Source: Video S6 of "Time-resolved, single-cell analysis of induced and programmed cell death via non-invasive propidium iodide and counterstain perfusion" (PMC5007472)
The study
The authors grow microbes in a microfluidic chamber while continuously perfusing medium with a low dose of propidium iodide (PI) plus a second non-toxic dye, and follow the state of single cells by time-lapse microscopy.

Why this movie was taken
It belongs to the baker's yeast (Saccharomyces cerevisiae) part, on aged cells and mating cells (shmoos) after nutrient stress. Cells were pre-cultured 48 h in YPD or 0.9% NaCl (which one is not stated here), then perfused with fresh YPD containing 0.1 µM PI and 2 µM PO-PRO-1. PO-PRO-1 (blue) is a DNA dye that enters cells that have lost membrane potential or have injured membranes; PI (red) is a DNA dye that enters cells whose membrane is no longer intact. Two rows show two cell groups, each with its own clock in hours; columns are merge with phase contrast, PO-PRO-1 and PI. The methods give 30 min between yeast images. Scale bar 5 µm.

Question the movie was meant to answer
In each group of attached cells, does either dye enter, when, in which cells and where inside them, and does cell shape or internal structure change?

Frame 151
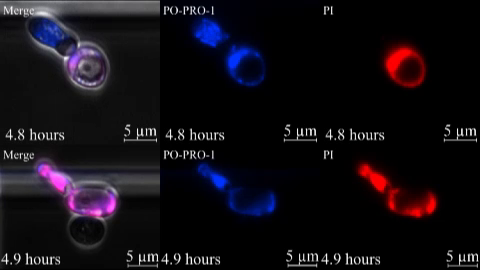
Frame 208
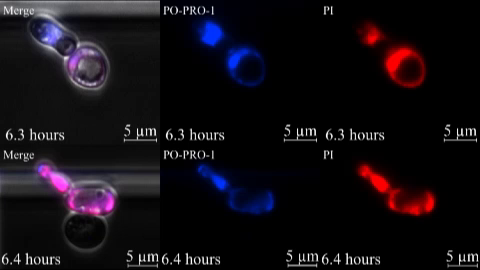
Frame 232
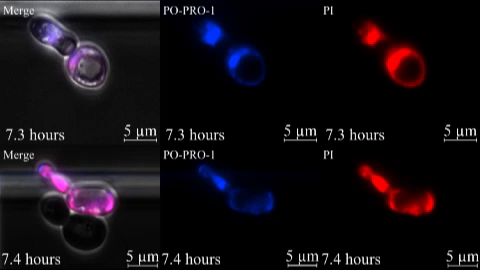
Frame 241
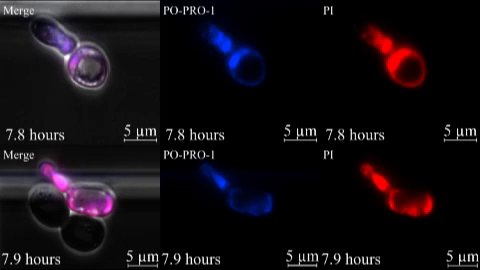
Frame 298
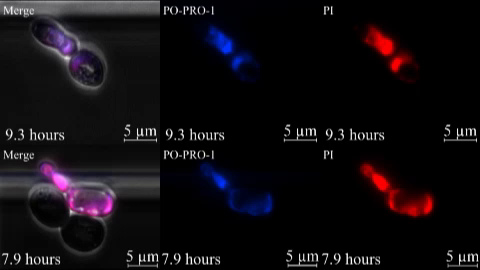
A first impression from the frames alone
Two attached dead cells lose their vacuoles within about half an hour, although their plasma membranes failed about six hours apart. Seen: the rounder cell clearly admits PI by 0.3 h and its partner only by 6.3 h. Yet the partner's dye-free junction compartment fills by 7.8 h, and the rounder cell's vacuole outline is lost by 8.3 h. If each vacuole failed at a set delay after PI entry, the two should not coincide. Inference: a shared trigger is possible, such as hydrolases escaping from the first vacuole at the junction, mechanical coupling, or a chamber-wide disturbance (the lower end cell also loses stain between 7.4 and 7.9 h). With one pair, coincidence is a real alternative. The notes give the two delays but do not discuss this near-synchrony.

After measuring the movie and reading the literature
Two joined dead yeast: vacuoles collapse in succession
In one attached pair of dead yeast cells (1 of 1 that could be timed) whose outer membranes failed about six hours apart, what appear to be their vacuoles collapsed in consecutive half-hour images, which could easily be chance.

The test that would decide this, collapse times in many touching pairs against separate dead cells, cannot be run: there is one pair, filmed every 30 min. The claim is therefore about 1 pair and 2 collapses.

The pair is two attached starved yeast cells, called a shmoo and an aged mating partner by the authors. The rounder cell has an enlarged vacuole that excludes both dyes. The elongated cell has a dark, dye-poor body beside the junction, probably its vacuole; no marker confirms this.

Both events are real. The file holds one image per 15 frames. The elongated cell shows traces of PI at 5.8 h and clear PI at 6.3 h. Between 7.3 and 7.8 h the junction body vanishes, PI at its site rises from 57 to 234, the far end dims and the cell narrows by about 3 px. Summed PI does not rise wherever the dividing line is drawn, so moved contents are likelier than new dye; saturation prevents a strict conservation claim.

The rounder cell has PI from 0.1-0.3 h and is unchanged at 7.8 h. At 8.3 h its vacuole ring is gone, its radius is about 2 px smaller and it has lost 36-39% of its PI. Its lumen does not stay filled. Drift and focus do not explain this.

So the collapses are in consecutive intervals, 0-1 h apart, after delays of about 2 h and at least 7.5 h. One fixed delay common to both cells does not hold.

A shared trigger does not follow. The rounder cell did not respond in the interval when its partner collapsed. Simple independent models put such closeness at 6-26%, before allowing for picking it out afterwards. On the other side, the elongated cell's junction changed slightly again at 8.3 h, and the elongated cell had an earlier large change at PI entry.

A chamber-wide event is not supported. In the lower group some regions dim at 7.9 h, but nothing collapses, total PI falls only 233 to 222, and a bud is growing against the cells; its own internal change came at 6.4 h. It is frozen after 7.9 h.

Four other yeast movies offer no second pair. The paper reports bursting under pressure and prints the 8.3 h end state, but not the timing comparison. The nearest outside paper opened describes sudden shrinkage at membrane failure. Independent late collapse is the best account; contact-driven collapse stays open at about one in seven.

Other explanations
1. Contact-dependent trigger, chemical or mechanical: the elongated cell's compartment fails first and brings on its neighbour's within an hour. About 16%. For: contact, proximity, order. Against: no rounder-cell response in the first interval; one pair; no hydrolase or pressure marker.
2. Chamber- or device-wide disturbance at about 7.3-8.3 h. About 8%. For: two events close together; in the lower group several ROIs dim at 7.4→7.9 h (big-cell right side PI 177→143, end-cell PI sum 28.4→22.7). Against: total PI there falls only 233→222, no internal structure collapses, a bud is growing against that group, and the end cell had been dimming since 4.4 h (40.8). The lower group's own internal change came earlier, at 5.9→6.4 h (big-cell centre PI 40→66). That row is frozen after 7.9 h and cannot test 8.3 h.
3. Focus or display artefact, about 2%: wall steady, all channels change, changes last to 13.8 h.
4. The junction body is a separate small cell that took up PI itself, about 4%. Against: simultaneous distal loss and no rise in summed PI for any dividing line; saturation keeps this from being decisive.

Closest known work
Nearest: PMC5007472 (source, opened, passages read): the same pair, vacuole bursting and the order of the deaths are reported. Left as new: only that the two collapses fall in consecutive images despite PI entry about six hours apart.
PMC6230929 (opened, passages read): photo-oxidised yeast shrink suddenly and expel contents as the plasma membrane fails; similar shrinkage, but at membrane failure, not hours later.
PMC8703914 (opened, passages read): wsc1 mutant zygotes die soon after cell fusion with large vacuoles and PI uptake; no timing of vacuole rupture in the passages read.
PMC8623074 (not opened; search result only): drug-induced vacuole membrane permeabilisation as a death route.
PMC2868043 (not opened; search result only): Prm1p in mating membrane fusion.
Ten title-and-abstract searches found no report of coupled post-mortem vacuole collapse in attached yeast.

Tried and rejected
One fixed delay after PI common to both cells: rejected for this pair. Same-interval synchrony: rejected. Lasting dye filling of the rounder vacuole: rejected. Drift and focus: rejected. Chamber-wide event: not supported, but not testable at 8.3 h. My earlier statement that summed PI in the elongated cell was 'unchanged', and that the two collapses differ in kind because only one cell shrank: weakened by a check, which shows dependence on the dividing line, saturation, and narrowing of the elongated cell too. First lower-row ROIs missed the cells; replaced by a check.

